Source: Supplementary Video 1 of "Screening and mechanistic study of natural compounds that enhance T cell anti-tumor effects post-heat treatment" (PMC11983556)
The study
The authors culture human Jurkat T cells for 24 h at 37, 38, 39 or 40°C, with or without traditional Chinese medicine injections or single compounds, return them to drug-free medium, and follow their proliferation, and their killing of K562-eGFP leukaemia cells in co-culture, by live imaging.

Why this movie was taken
It is cited with the assay of injections on Jurkat cells pretreated at 39°C. It shows one whole well of a 96-well plate in phase contrast (4X), with no fluorescent marker visible. The yellow outlines are probably the software's cell-recognition mask, and the purple rim probably marks the well edge or area outside the analysis; neither is labelled. Which treatment this well received is not stated. Images were taken every 2 h; the printed clock runs from 0d 12h to 2d 18h. Field 6.78 x 6.78 mm; scale bar 2 mm.

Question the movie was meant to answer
How do the number and distribution of cells in the well change, if at all, over the recording?

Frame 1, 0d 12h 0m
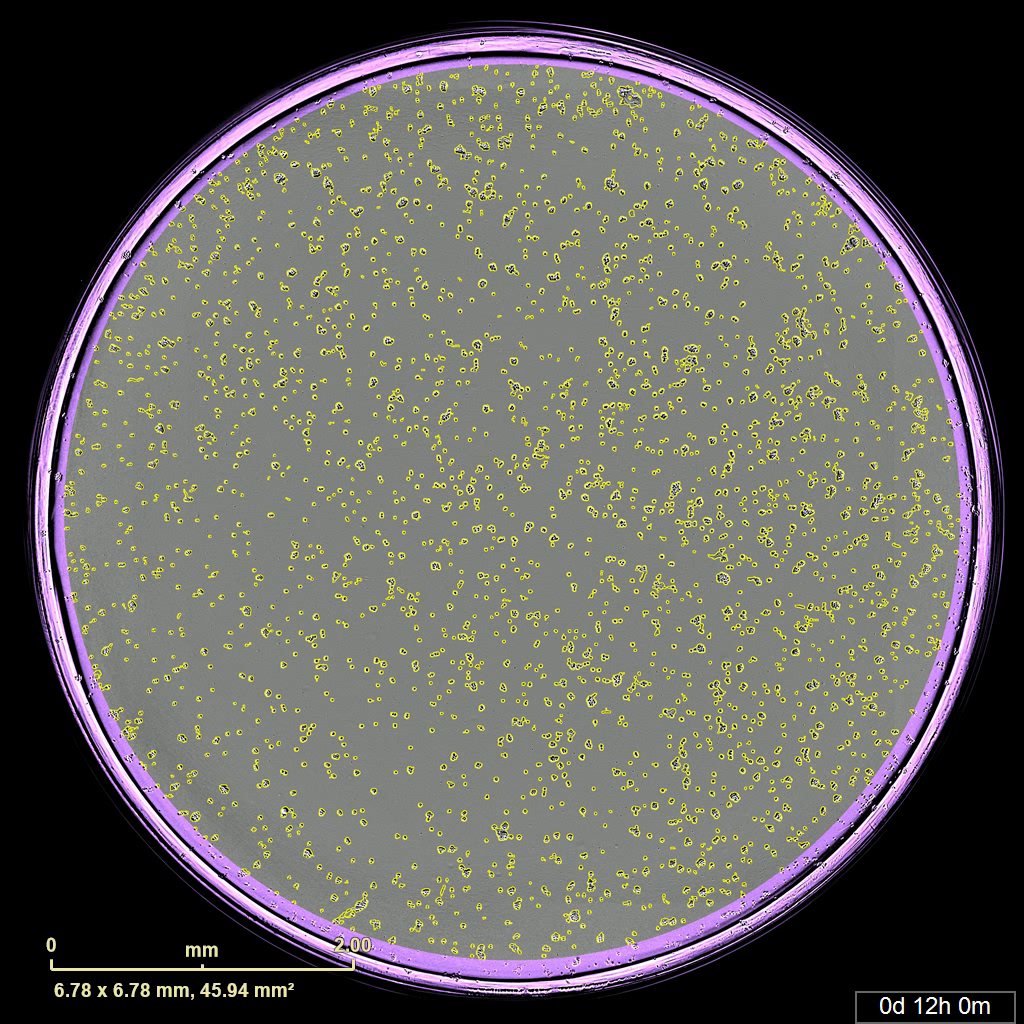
The well holds Jurkat cells, a human T-cell leukaemia line that grows in suspension: the cells do not spread on plastic but settle and rest on the floor as rounded bodies. They divide without antigen or added IL-2; in other work this is tied to their leukaemic signalling, including PI3K–Akt activity left unchecked by loss of PTEN and a second lipid phosphatase, SHIP1 (PMC5941560), and a healthy culture doubles in roughly one to one and a half days. Fever-range heat can engage the heat-shock response, but its effect on growth is not a given: in other work Jurkat growth and viability were not detectably changed at 39.5°C (PMC3395604). The experiment therefore asks how cells proliferate after 24 h of warming, with or without a drug. This well's treatment is not given, so its growth cannot be credited to one.

At 12 h the population is sparse, with about one sixth of the floor inside cell outlines. Many cells lie singly or in pairs, and others sit in compact clumps of several cells, more often than chance overlap at this density would give; they probably combine daughters that stayed together with neighbours held by homotypic adhesion. Density is uneven, higher across one half of the well than the other (about 19% against 14% cover), most likely from seeding and settling. Space is not limiting, so net division should raise the cover of the whole well, whereas drift would only rearrange cells, and clumps could grow by either route.

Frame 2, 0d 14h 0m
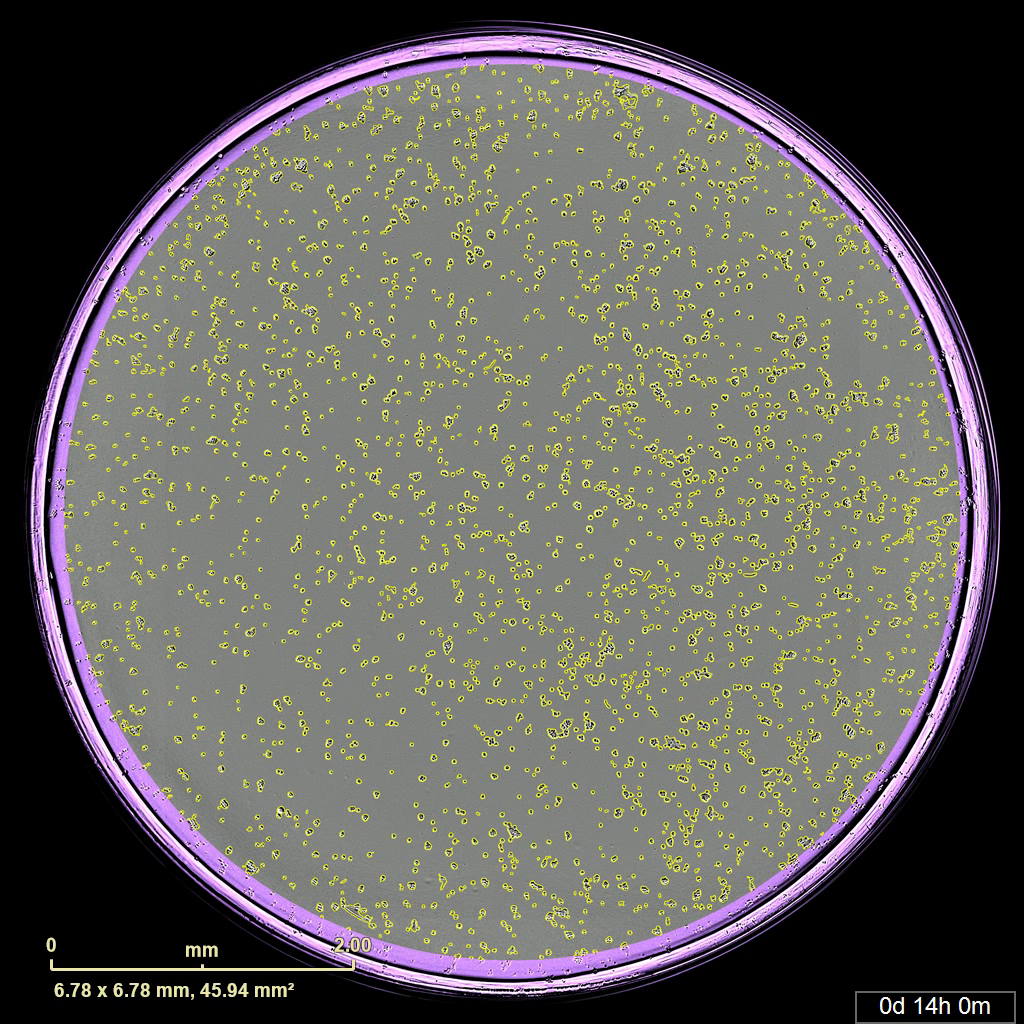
The Jurkat cells have been rearranged across the floor, with no clear gain in number. Most singles and clumps near the well edge can no longer be matched to their positions two hours ago, as expected for cells that rest on plastic without anchoring. Medium convection or plate movement during scanning probably shifted them; crawling may add a little, but Jurkat cells migrate poorly on plastic without an integrin ligand.

The population keeps its structure through this reshuffling: singles, pairs and compact clumps all persist, and the same half of the well stays denser. The displacement was therefore too short or too uneven to mix the well. Clumps remaining common fits real cohesion between cells, although without tracking them individually, breakup and re-formation cannot be excluded.

At a doubling time of 24–36 h, two hours would add only about 4–6% more cells, too little to judge by eye here, so unchanged density does not indicate arrest.

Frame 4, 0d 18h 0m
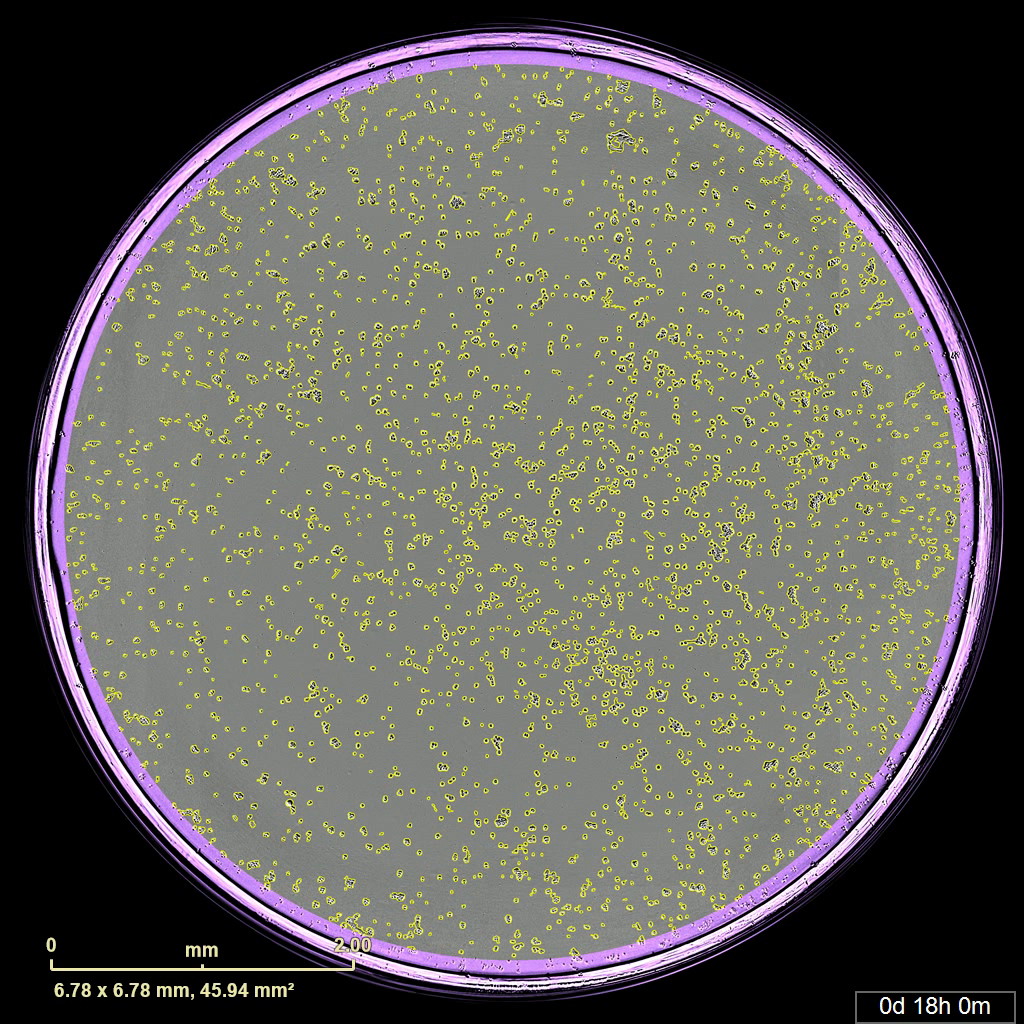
The Jurkat cells are gathering locally as they keep shifting. By 18 h several aggregates, mostly in the denser half and near the upper edge, are larger than most seen at 14 h, and many small groups now crowd the floor just off the well centre. Clumps of about four or more cells rise from roughly 26% to 30% of the covered floor. Four hours is less than one cell cycle, so division alone could hardly build these clumps. Drifting cells and small clumps probably met and stayed together, through homotypic adhesion (LFA-1 binding ICAMs is one candidate) or simply by settling side by side. One large clump that sat against the upper wall at 14 h probably moved about 0.3 mm inward as a unit, which shows transport and cohesion acting together.

The sparse side remains sparse and still holds mostly singles and small groups, so movement has not evened out the well. Covered floor over the whole well is about 7% greater than at 14 h, close to the 8–12% more cells expected at a doubling time of 24–36 h, but clumping hides individuals. Proliferation is therefore plausible but not yet demonstrated.

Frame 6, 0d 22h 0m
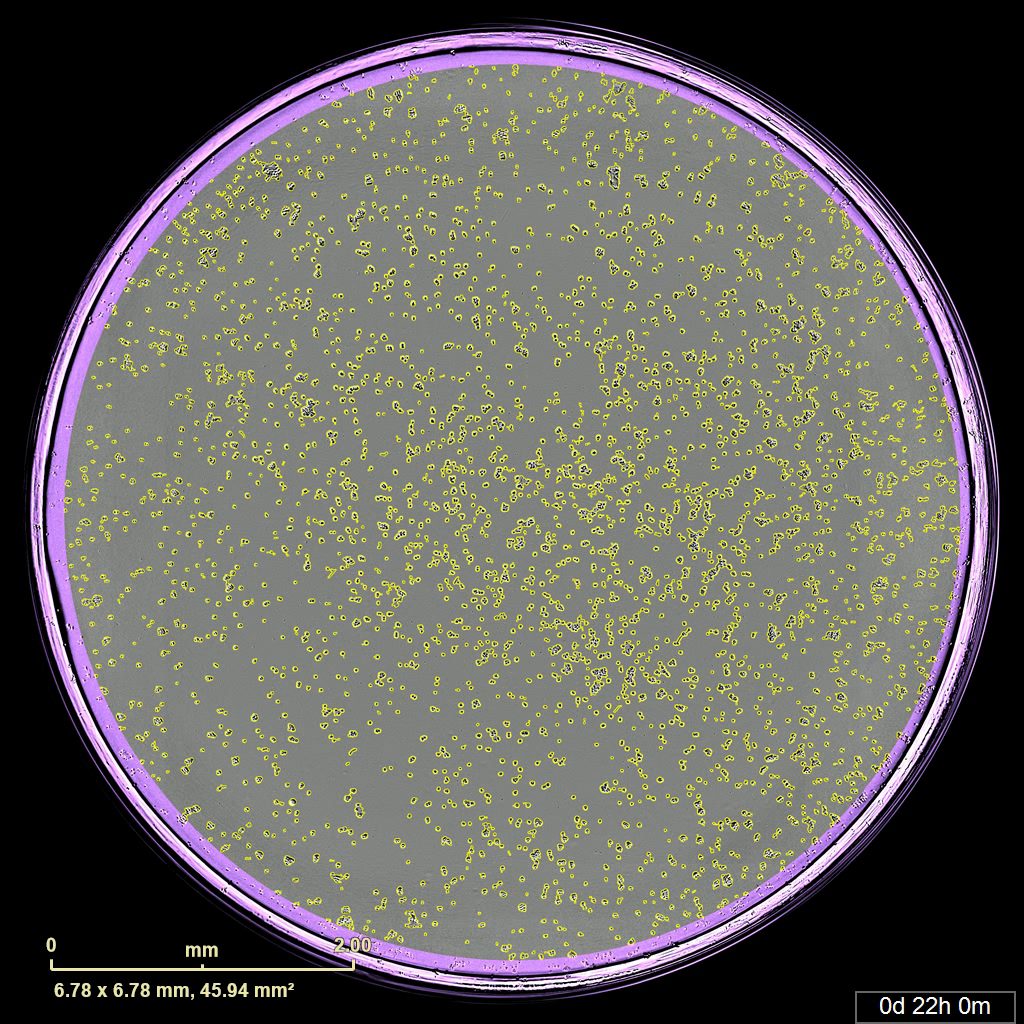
The Jurkat cells now occupy more of the floor, particularly around the well centre and into the upper part of the formerly sparse half, while the outer margin on that side and parts of the lower floor stay thinly populated. The denser half is not depleted, so drift alone is an incomplete explanation and some division is likely. Covered floor has risen about 20% in the ten hours since the first frame, at the low end of the roughly 20–35% more cells that a doubling time of 24–36 h would give; no individual mitosis is resolved.

Individual aggregates do not last unchanged: several large clumps of the denser half have been replaced by smaller groups, so many contacts are probably weak and reversible. Yet the population as a whole has not dispersed, since clumps still make up about a third of the covered floor, slightly more than at 18 h. The large clump that left the upper wall remains recognisable while it travels another 0.2 mm, a compact clump in the sparser half shifts less than about 0.1 mm, and the crowd just off centre stays in place. Drift is therefore uneven, and some groups do cohere for hours.

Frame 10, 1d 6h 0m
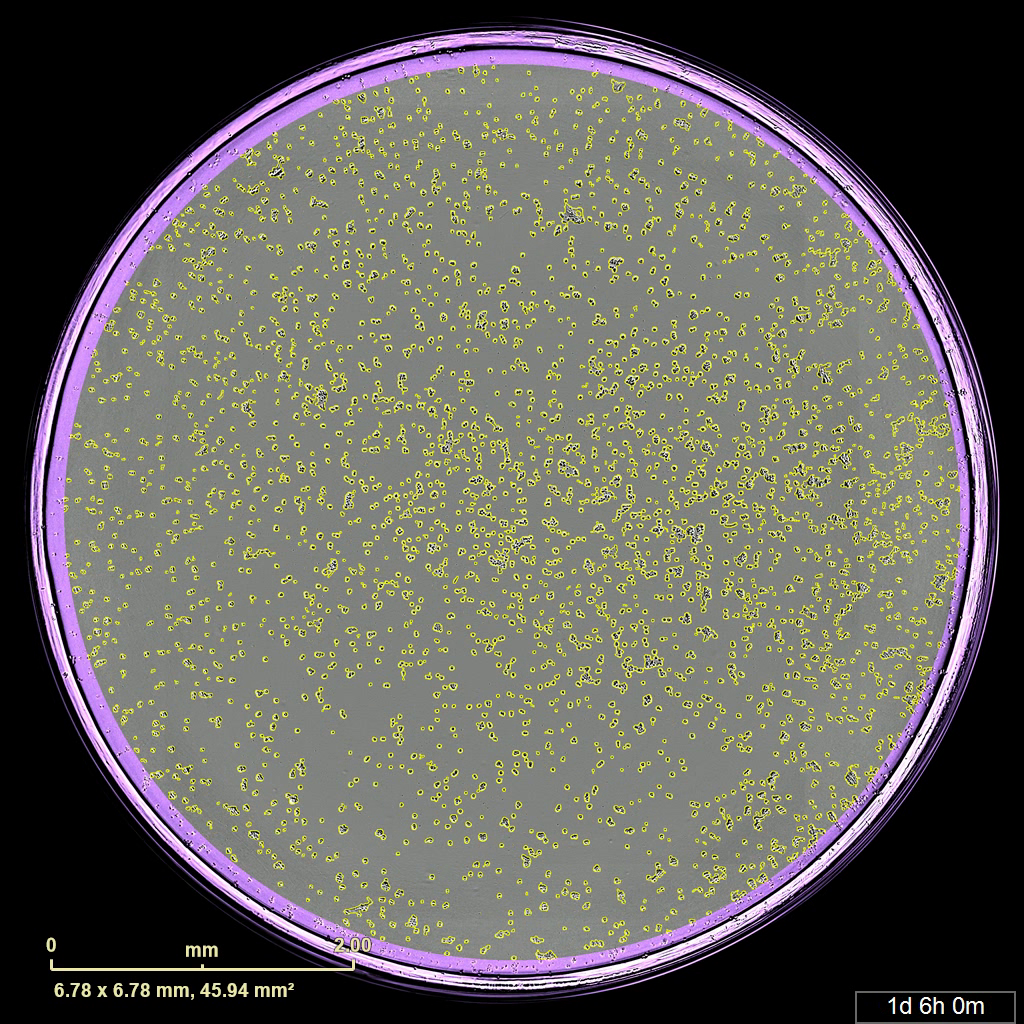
The Jurkat population is probably still dividing, and its new cells are spreading over the floor more than they enlarge clumps: clumps hold steady at about a third of the covered floor. Over these eight hours more cells appear along the margins, including the outer strip of the formerly sparse half that was thin at 22 h, while the crowded region beside the centre is not depleted. A gain at the edges without a loss elsewhere favours proliferation over redistribution alone. Covered floor rises about 10%, and distinct dark cell bodies about 17%. Doubling every 24–36 h would add roughly 17–26%, so growth is probably at the slow end of that range or below it.

Many aggregates appear and vanish within a few hours, supporting weak, reversible contacts. Others hold together: one compact clump near the upper margin of the sparser half stays within about 0.1 mm while changing outline, and the large clump that came from the upper wall drifts nearly 0.4 mm further inward without breaking up. A clump that travels intact is cohesive rather than merely anchored to the plastic. The lower central floor stays sparse: drift reshuffles neighbours but still has not mixed the well.

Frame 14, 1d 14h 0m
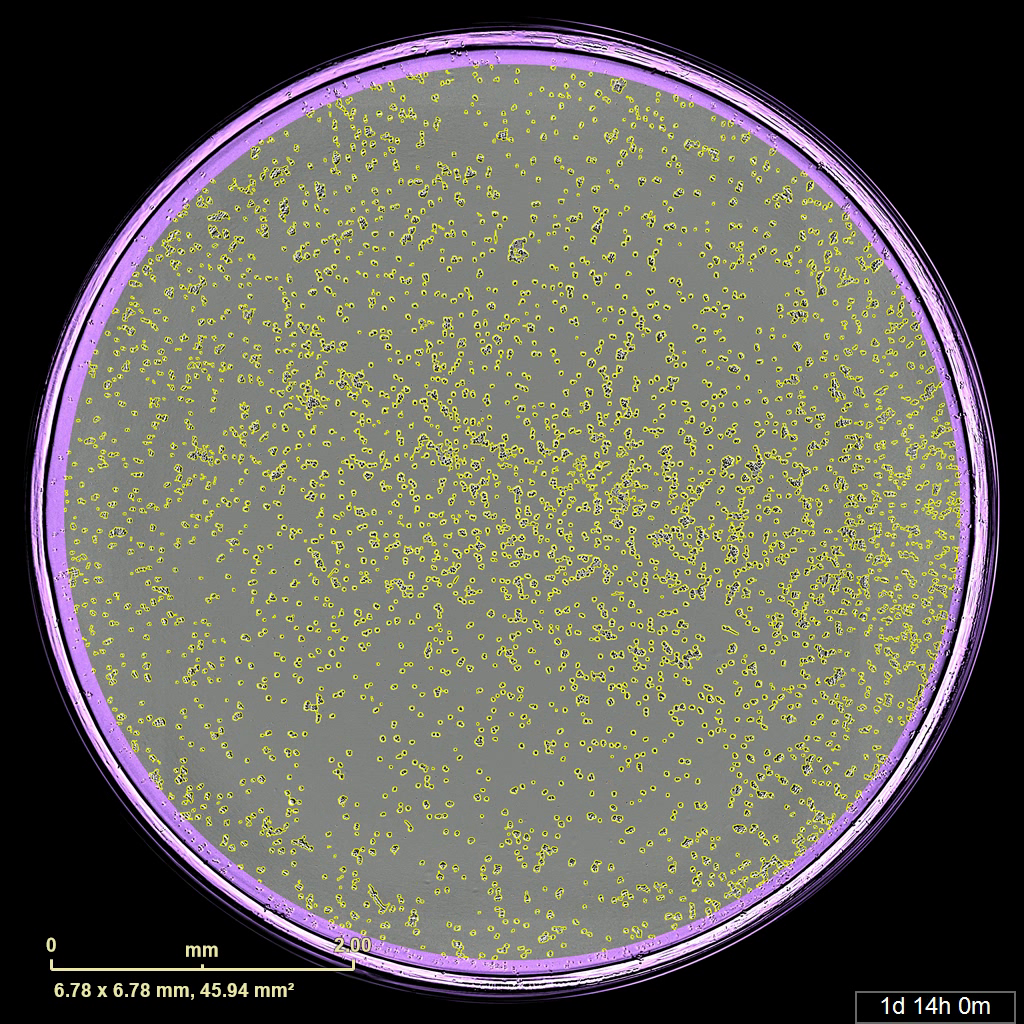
The Jurkat population keeps expanding and now clumps as it does so. It gathers most visibly in the strip beside the well wall on its denser side, where cover rises from about 25% to 33%, and small cells and short chains build up there over several hours and remain. Clumps also become more frequent in the upper part of the formerly sparse half. The crowded central band grows denser too, which favours continued division, while the floor above it on the denser side thins slightly. Some of the gain at the wall is therefore probably cells carried there by medium convection or plate movement, and weaker phase contrast near the wall makes detection there less certain.

Clumps of about four or more cells rise from a third to over two fifths of the covered floor, and the largest ones become about twice as common. Chance contact in crowded places accounts for part of this, but the clumping exceeds what scattered cells at the same local density would show, so cells probably also adhere or daughters stay together. The large clump from the upper half has drifted another 0.4 mm, still whole, to rest above the centre.

The lower central floor stays sparse, and open plastic remains, so physical crowding is unlikely to limit growth. Covered floor rises about 13%; doubling every 24–36 h would add 17–26%, but clumped cells overlap and make cover an underestimate.

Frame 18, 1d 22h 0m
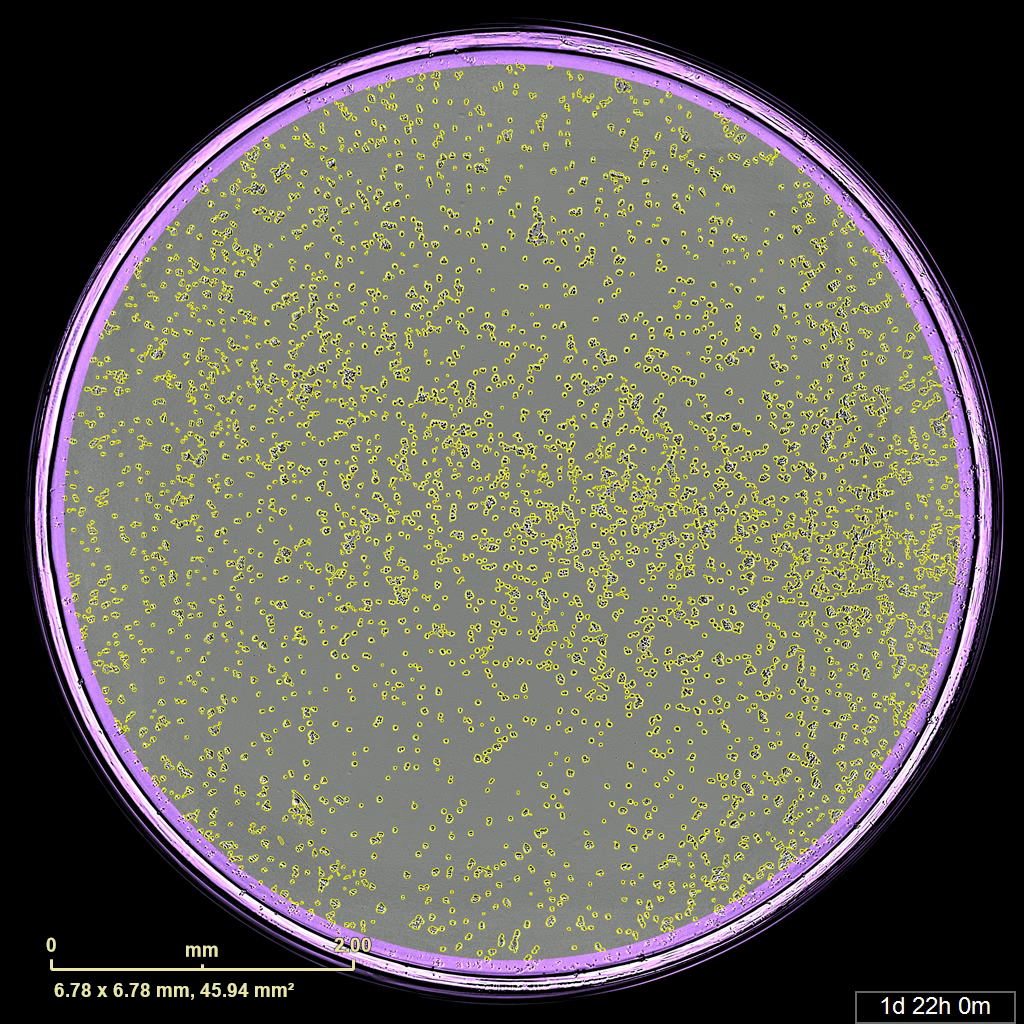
The Jurkat cells are mainly packing together: covered floor rises only about 6%, separate groups become fewer, and clumps now make up about half of the covered floor, up from about 44%. Dense, many-celled clumps nearly double in number. Cells brought together along the central band and beside the denser wall probably adhere or are pressed into contact, and daughters born inside a clump would add to it. Because packed cells hide one another, the small rise in cover does not show that division has slowed; 17–26% growth, expected for doubling in 24–36 h, cannot be excluded.

Redistribution continues. The inner part of the formerly sparse half fills modestly, while the strip along its side wall does not change. The crowded patch beside the centre, tight at 1d 18h, is looser by 1d 22h, without the surrounding central region losing cover, so its cells probably moved only a short way. The lower central floor thins slightly and the floor above the band stays thin, so drift is not evening out the well.

Most groups again cannot be followed, but the compact clump above the centre moves only about 0.2 mm and looks larger and more elongated. It probably collected passing neighbours, with division inside it also possible. No widespread cell breakdown is evident.

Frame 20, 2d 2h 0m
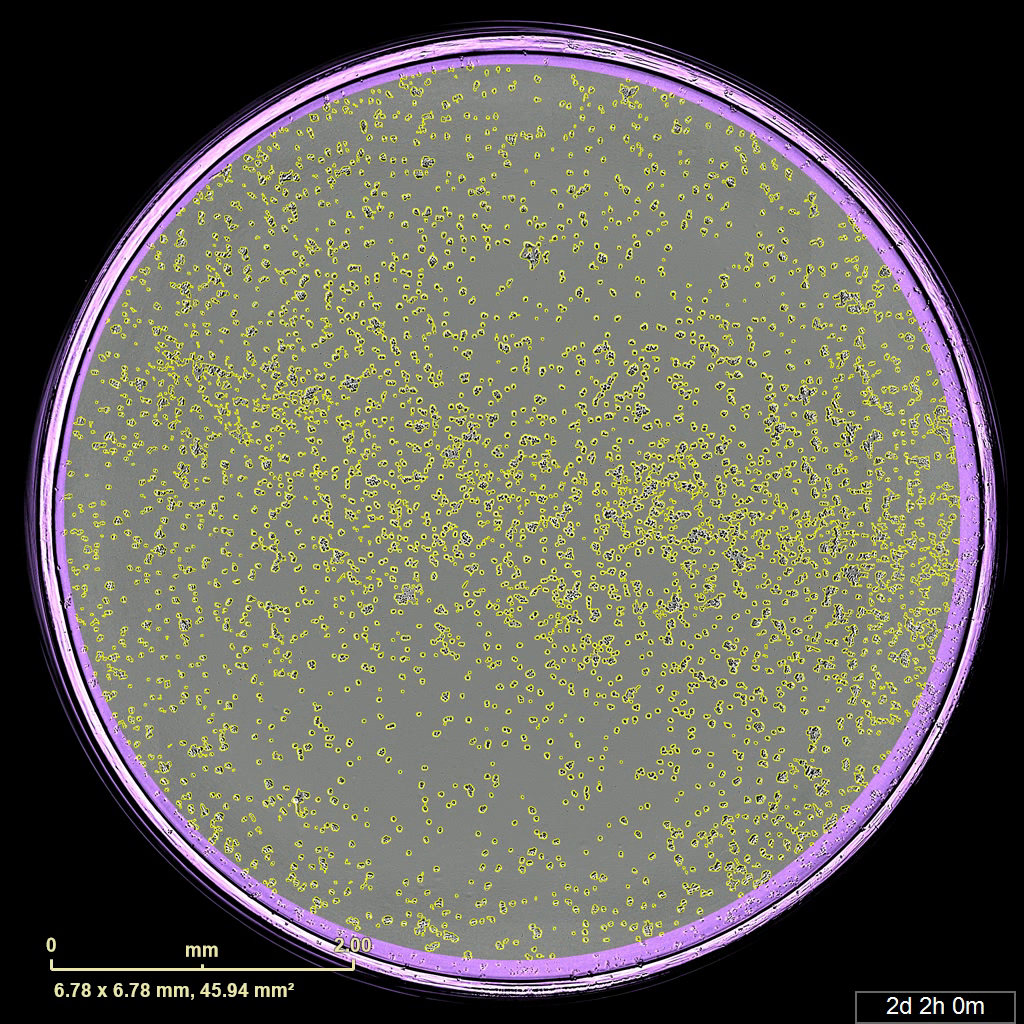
The Jurkat cells are being redistributed again, now collecting in the formerly sparse half. A patch between the wall and the centre that was already moderately crowded thickens over four hours, its cover rising from about 27% to 35%. Doubling every 24–36 h would add only about 8–12% in that time, so local division could hardly build it, and currents or plate motion probably swept cells together. No single source is evident: the lower floor on the same side does not thin, and cells probably came from several neighbouring areas. Thin outlines without a clear dark body run between cells in the patch, but small isolated outlines are barely more common there; weak contrast that splits or joins the mask is therefore likelier than a build-up of fragments from dying cells.

The compact clump above the centre moves about 0.15 mm in the first two hours, then stays nearly still. It is now rounder and smaller, so its earlier enlargement was not lasting growth: cells probably detached or packed closer. Crowding continues beside the denser wall and through the central band. Covered floor over the whole well rises about 4%, so net proliferation remains plausible, but this interval adds little evidence for it.

